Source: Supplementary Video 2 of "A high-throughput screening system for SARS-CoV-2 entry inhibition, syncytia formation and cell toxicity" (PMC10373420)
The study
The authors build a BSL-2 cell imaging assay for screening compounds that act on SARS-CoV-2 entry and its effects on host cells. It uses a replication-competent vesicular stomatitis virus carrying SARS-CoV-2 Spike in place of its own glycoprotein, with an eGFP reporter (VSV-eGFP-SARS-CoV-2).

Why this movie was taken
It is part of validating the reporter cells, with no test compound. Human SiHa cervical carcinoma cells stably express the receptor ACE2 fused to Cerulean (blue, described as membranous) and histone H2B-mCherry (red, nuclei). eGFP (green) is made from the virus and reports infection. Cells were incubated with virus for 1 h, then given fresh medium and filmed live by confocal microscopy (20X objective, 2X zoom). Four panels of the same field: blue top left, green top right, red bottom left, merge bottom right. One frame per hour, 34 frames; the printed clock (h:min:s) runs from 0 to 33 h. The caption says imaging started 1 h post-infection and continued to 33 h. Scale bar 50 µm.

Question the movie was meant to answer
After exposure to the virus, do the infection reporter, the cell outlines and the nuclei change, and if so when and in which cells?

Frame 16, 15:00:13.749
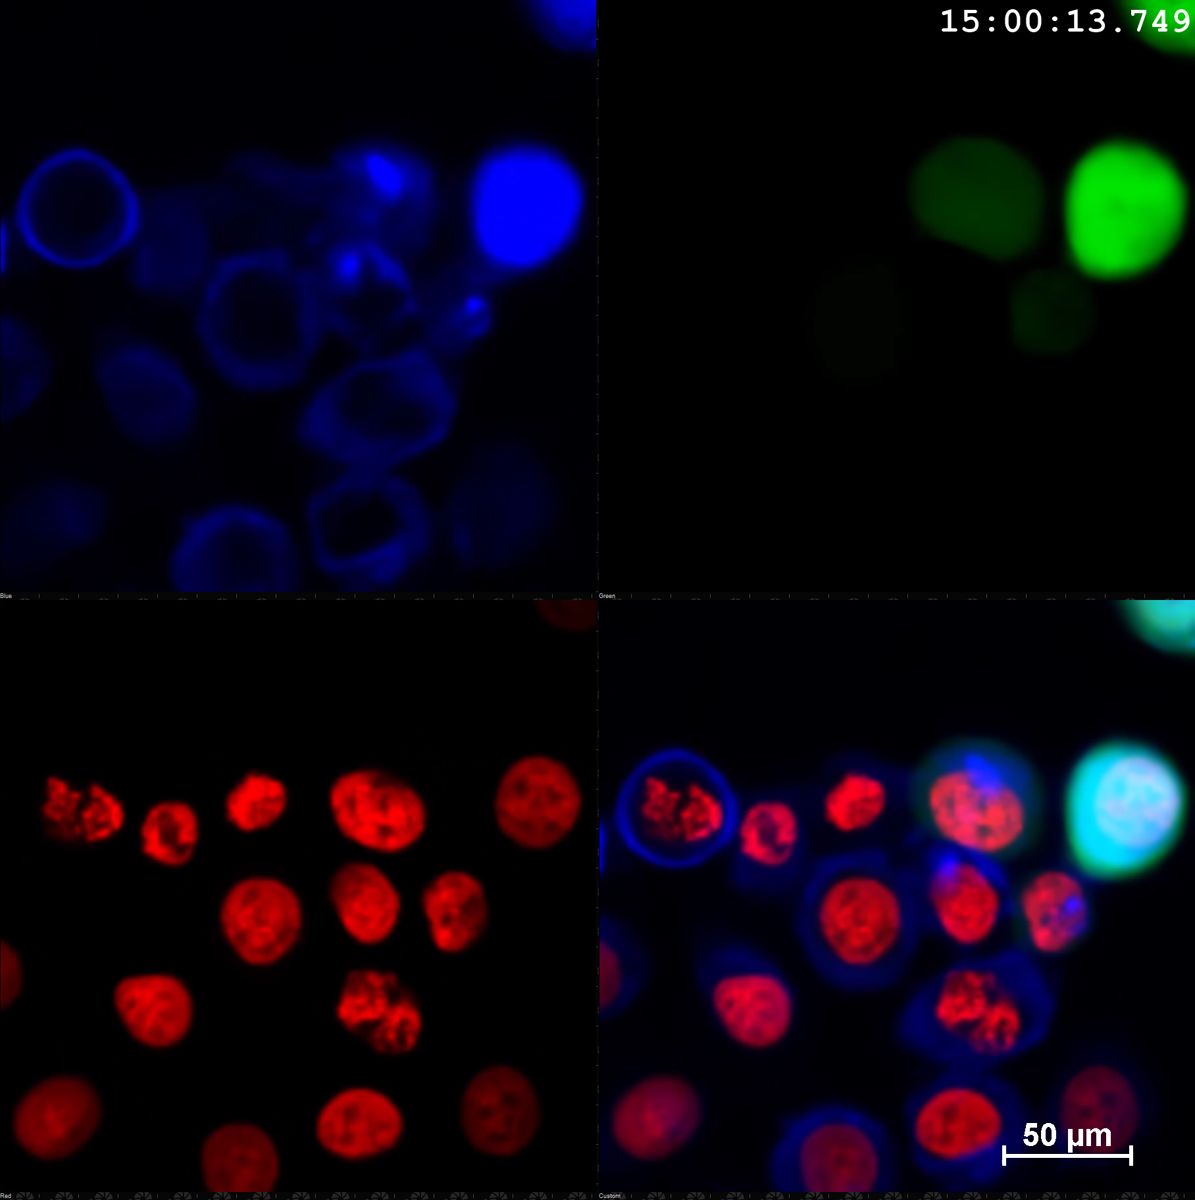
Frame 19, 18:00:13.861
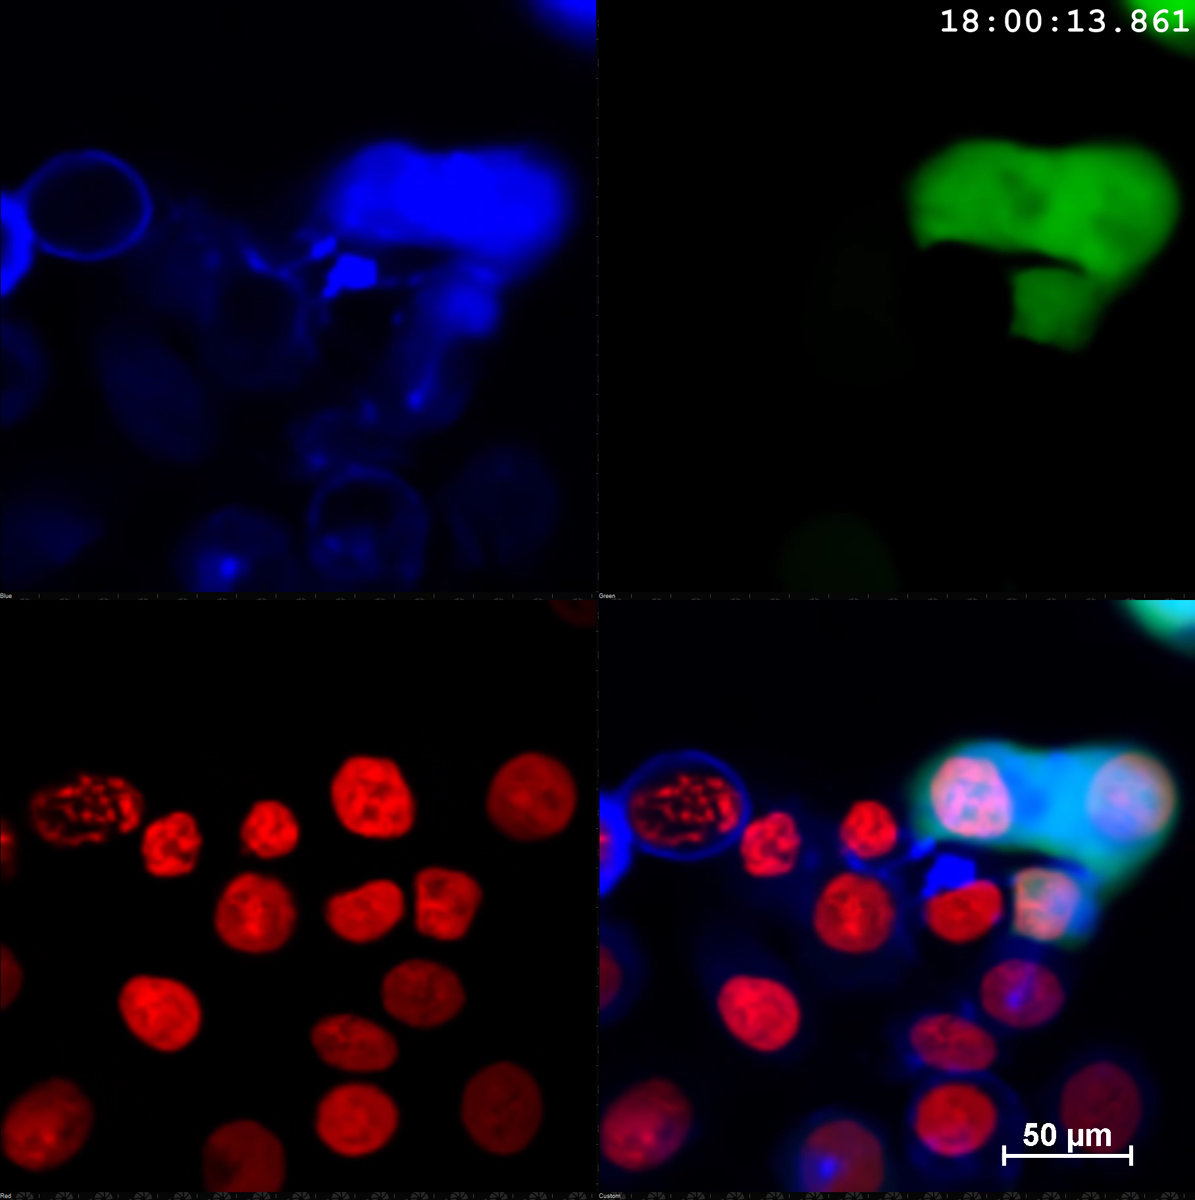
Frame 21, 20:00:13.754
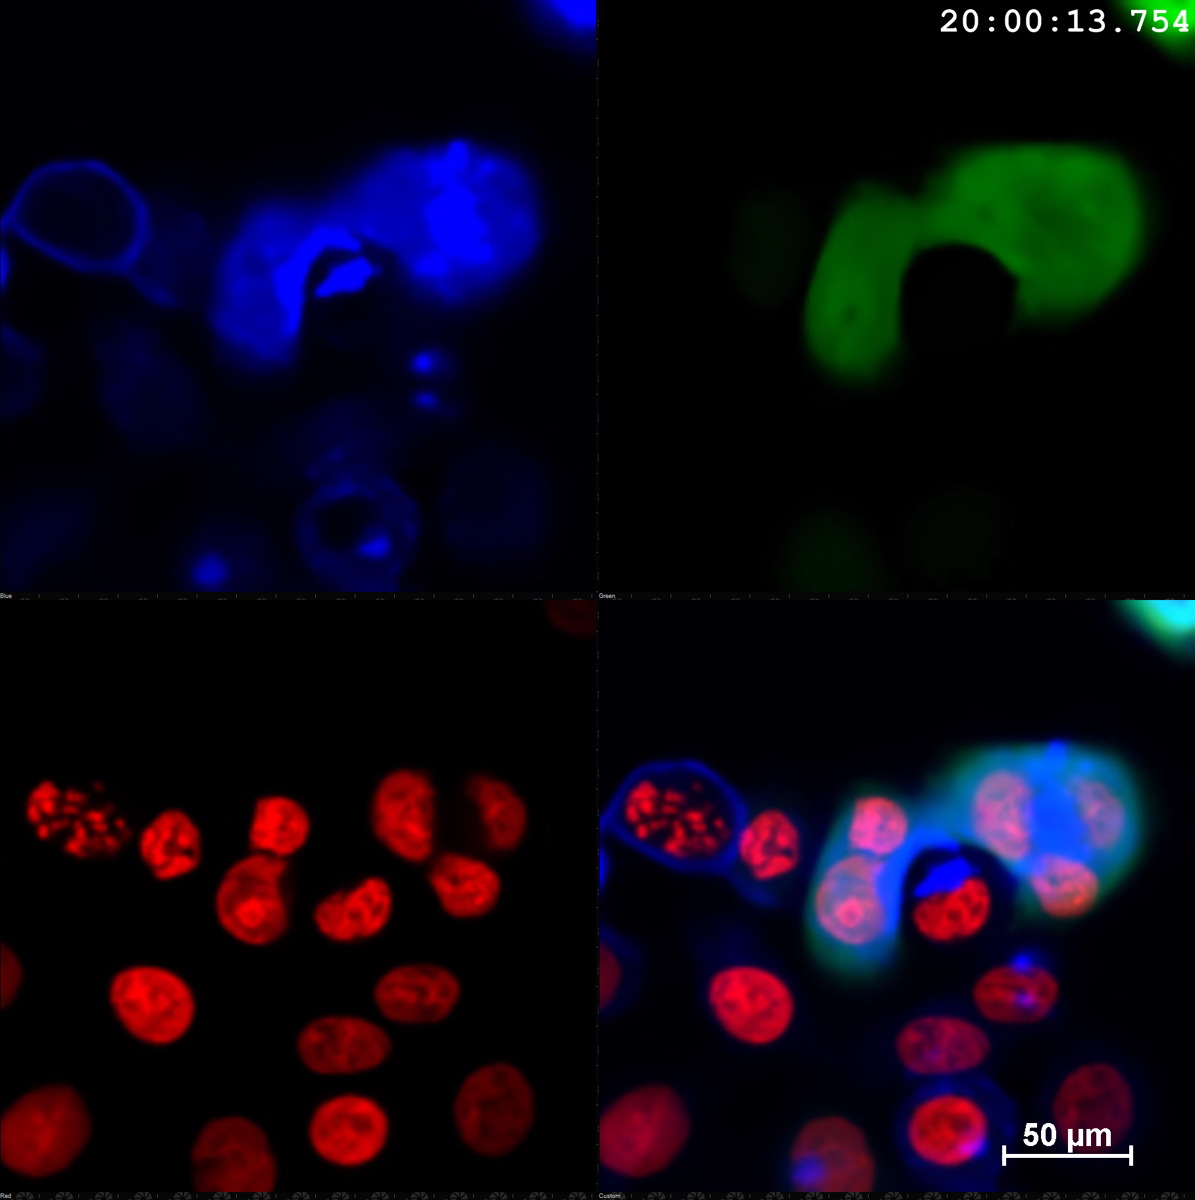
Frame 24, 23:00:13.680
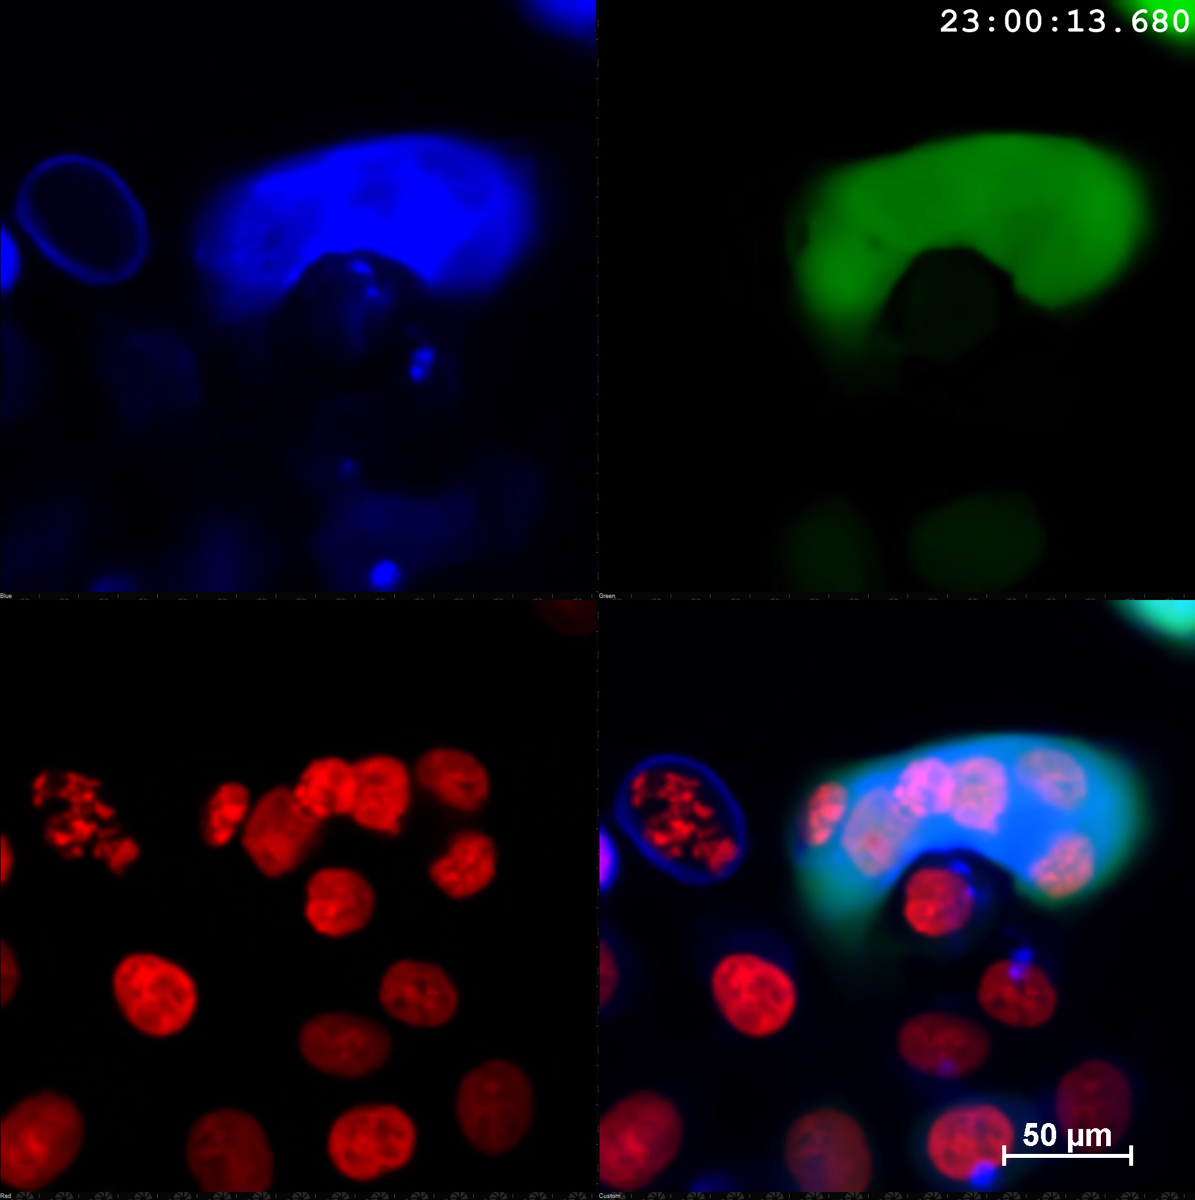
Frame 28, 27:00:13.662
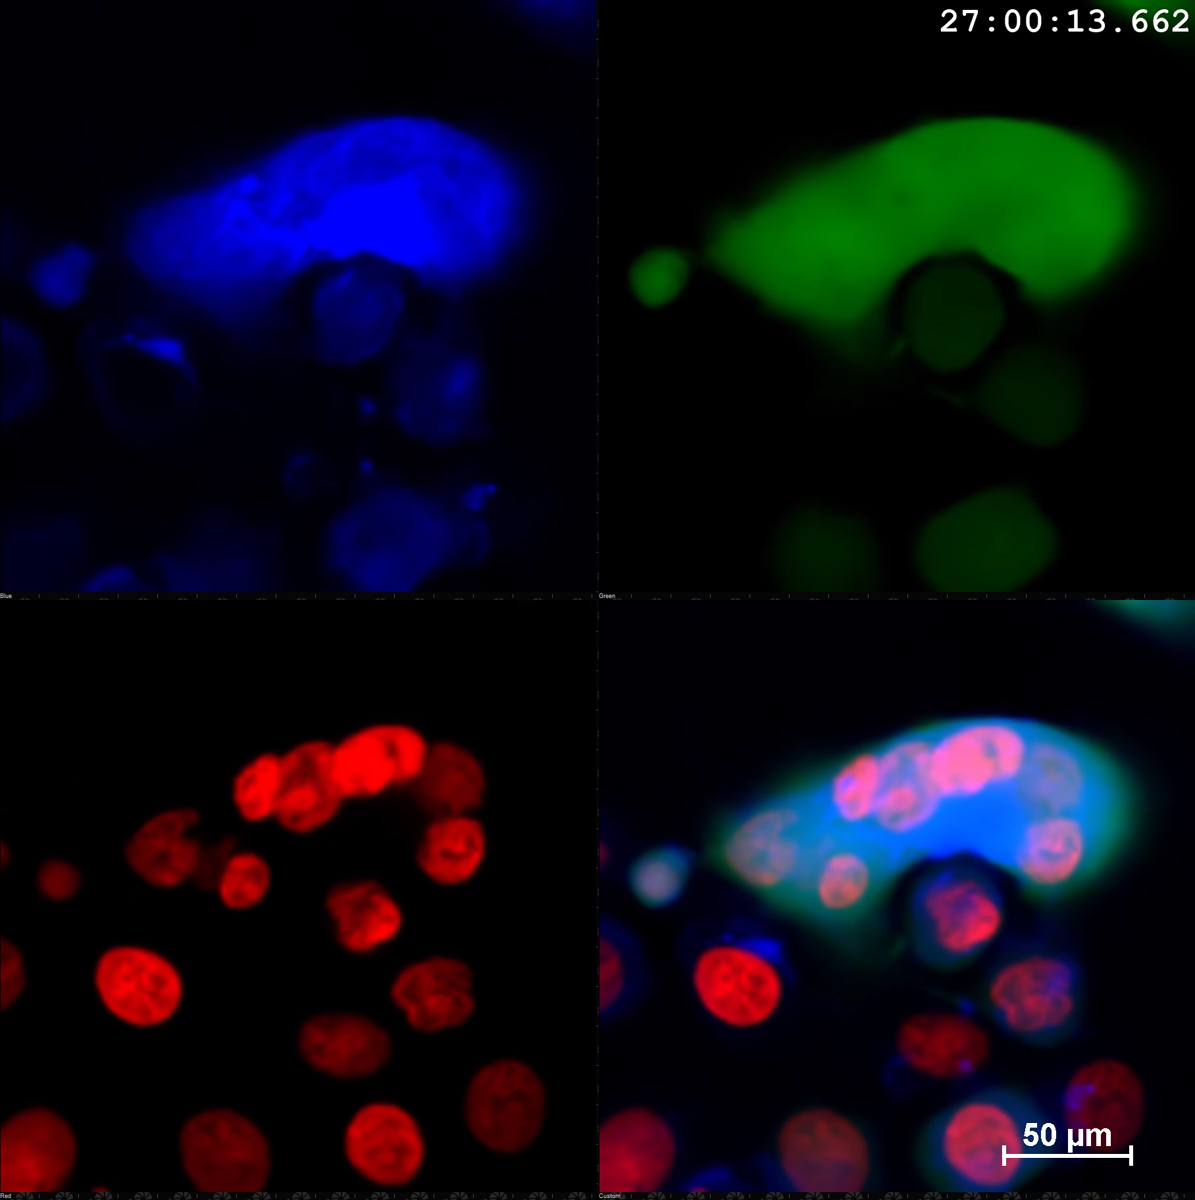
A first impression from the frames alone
A cell nearly enclosed by the syncytium packs away its ACE2 and resists fusion but not infection. Frames: its rim breaks into patches at 15 h, forms a dense cap flattening the nucleus by 18 h, and the syncytium then wraps it from 20 h while a dark boundary persists to 33 h. eGFP is faint from about 21-22 h and rises slowly. The other daughter of the same division fused by 18 h, so lineage and approximate cycle stage do not explain the difference. Inference: removal of surface ACE2 leaves too little receptor for Spike-driven fusion, while virus or a few small pores still deliver infection. Altered protease or cortical tension could also do this.

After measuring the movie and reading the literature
Receptor cap on one cell that stayed unfused
One cell wrapped by a virus-made giant cell gathered its tagged ACE2 receptor into a cap, looked unfused to the end of the film and slowly turned green, but two of two neighbours that also formed ACE2 patches did fuse, so the cap alone does not explain the resistance.

The tests that would establish a cause, surface ACE2 staining, Spike labelling, photobleaching and a z-stack, cannot be done on this film. What follows is one cell in one field and one plane.

The described cell is real. It is one of two daughters born at about 4 h. It has a mostly even ACE2 rim until about 12 h; between 14 and 17 h this collapses into a bright cap on the upper side. Rim evenness falls from about 0.8 to 0.2, and the cap grows to about 25 µm long with about half the local blue, indenting the nucleus. The syncytium then curves round it. Its eGFP appears at 21 h and climbs slowly to 58 by 33 h, when most syncytial nuclei read 115-130; cells that fuse jump within a frame. At 33 h the syncytial chromatin moves to the nuclear edge and this cell's does not, supporting but not proving separation, since two other unfused infected cells split one and one. Two qualifications: the cap disperses at 22-24 h, and from 30 h the dark line at the upper contact is partly filled and at some angles unresolved.

The proposed cause, that packing ACE2 away prevents fusion, is not supported. Of three tracked patched cells beside the early infected cells, two fused: the other daughter (patch at 7-8 h) and the upper neighbour (patch at 9-10 h), both at 18 h. These counterexamples are imperfect. The daughter's patch shrank and its rim evened out before fusion, and the upper cell's blue doubled as it became infected. Low surface ACE2 could therefore still delay fusion. But the enclosed cell did not fuse in the nine hours after its cap dispersed. The tag sits on the inner end of ACE2 and cannot report surface receptor.

ACE2 clustering at contacts with Spike cells is known: clusters of 10-20 µm form and promote fusion, and fusion proceeds from such contacts, sometimes after a wait. The cap probably belongs to that class, with Spike inferred from eGFP. The slow green rise resembles that of two unfused cells elsewhere, so local virus is enough; a pore is not excluded.

Patches at contacts appear by eye in two of four infected movies opened, both drug-treated; the untreated control fuses without them, and no second enclosed capped cell was seen in five movies. The automated score failed to discriminate.

Fig. 3 prints this cell at two times; the text read does not discuss it. The finding is a true single-cell observation whose proposed cause is unproven and partly contradicted.

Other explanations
1. Too little surface ACE2 left, so fusion fails (first reader). For: median rim blue halves; the two capped cells that fused took about 8-10 h, while the left neighbour fused about 1-2 h after its patch at frame 19; recovery of the right sister's rim before fusion would fit. Against: 2 of 3 patched cells fused; no fusion in the 9 h after the cap dispersed; the C-terminal tag cannot separate surface from internal ACE2 or show ectodomain shedding. About 20%; a delay is not excluded.
2. Cortical actin or protease state. For: published junctional actin block. Against: nothing measured here. About 10%.
3. Cell above or below the syncytium without true apposition. For: one plane; dark gap at the sides. Against: the syncytium curves round it for about 14 h, and the gap nearly closes at the top. About 10%; needs a z-stack.
4. Slow leak through small pores rather than infection. For: slow rise; partly filled boundary late. Against: the lower-right and bottom cells, away from the syncytium, rise comparably. About 5%; needs photobleaching.
5. eGFP bleed-through into blue: does not explain the cap, which forms while this cell's eGFP is 0; may add to diffuse blue after about frame 26.

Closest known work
Nearest: PMC10507024 (opened, passages). Spike-cell contact drives ACE2-GFP into 10-20 µm, almost immobile synapse-like clusters that promote fusion. Same: site and size. Differs: transfected co-culture, clusters within minutes.
PMC8104966 (opened, passages): ACE2/Spike synapses precede all observed fusions, often within minutes but frequently longer.
PMC11820142 (opened, passages): actin bundles at junctions block Spike-driven fusion.
PMC11784143 (opened, passages): surface ACE2 signal falls over 24 h after RBD binding.
PMC10373420: source paper.
Left as new: one cell in a replicating-virus culture with a long-lived cap, wrapped, infected and apparently unfused for about 16 h; not found in the passages read.

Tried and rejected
Bleed-through as the source of the cap: rejected, eGFP is 0 when it forms. Automated evenness across movies: failed as a test. Cell-frames below 0.3 were 13% in uninfected movie 3, 27% in movie 4 (where I see no cap by eye), 6% in movie 9, 45% in movie 5 and 16% in the main movie; so the score catches ordinary uneven rims, and the cross-movie statement rests on eye only. Evenness in tracked cells is also imperfect: the left neighbour read 0.42-0.44 at frames 8-11 without a clear cap, and the lower-left daughter 0.19-0.30 at some late frames without eGFP. Segmentation was unreliable for the enclosed nucleus at frame 21 and the upper nucleus at 17-18. Not runnable from these files: surface ACE2 stain, endocytosis block, Spike antibody, photobleaching, z-stack. Literature search covered openly licensed titles and abstracts only.

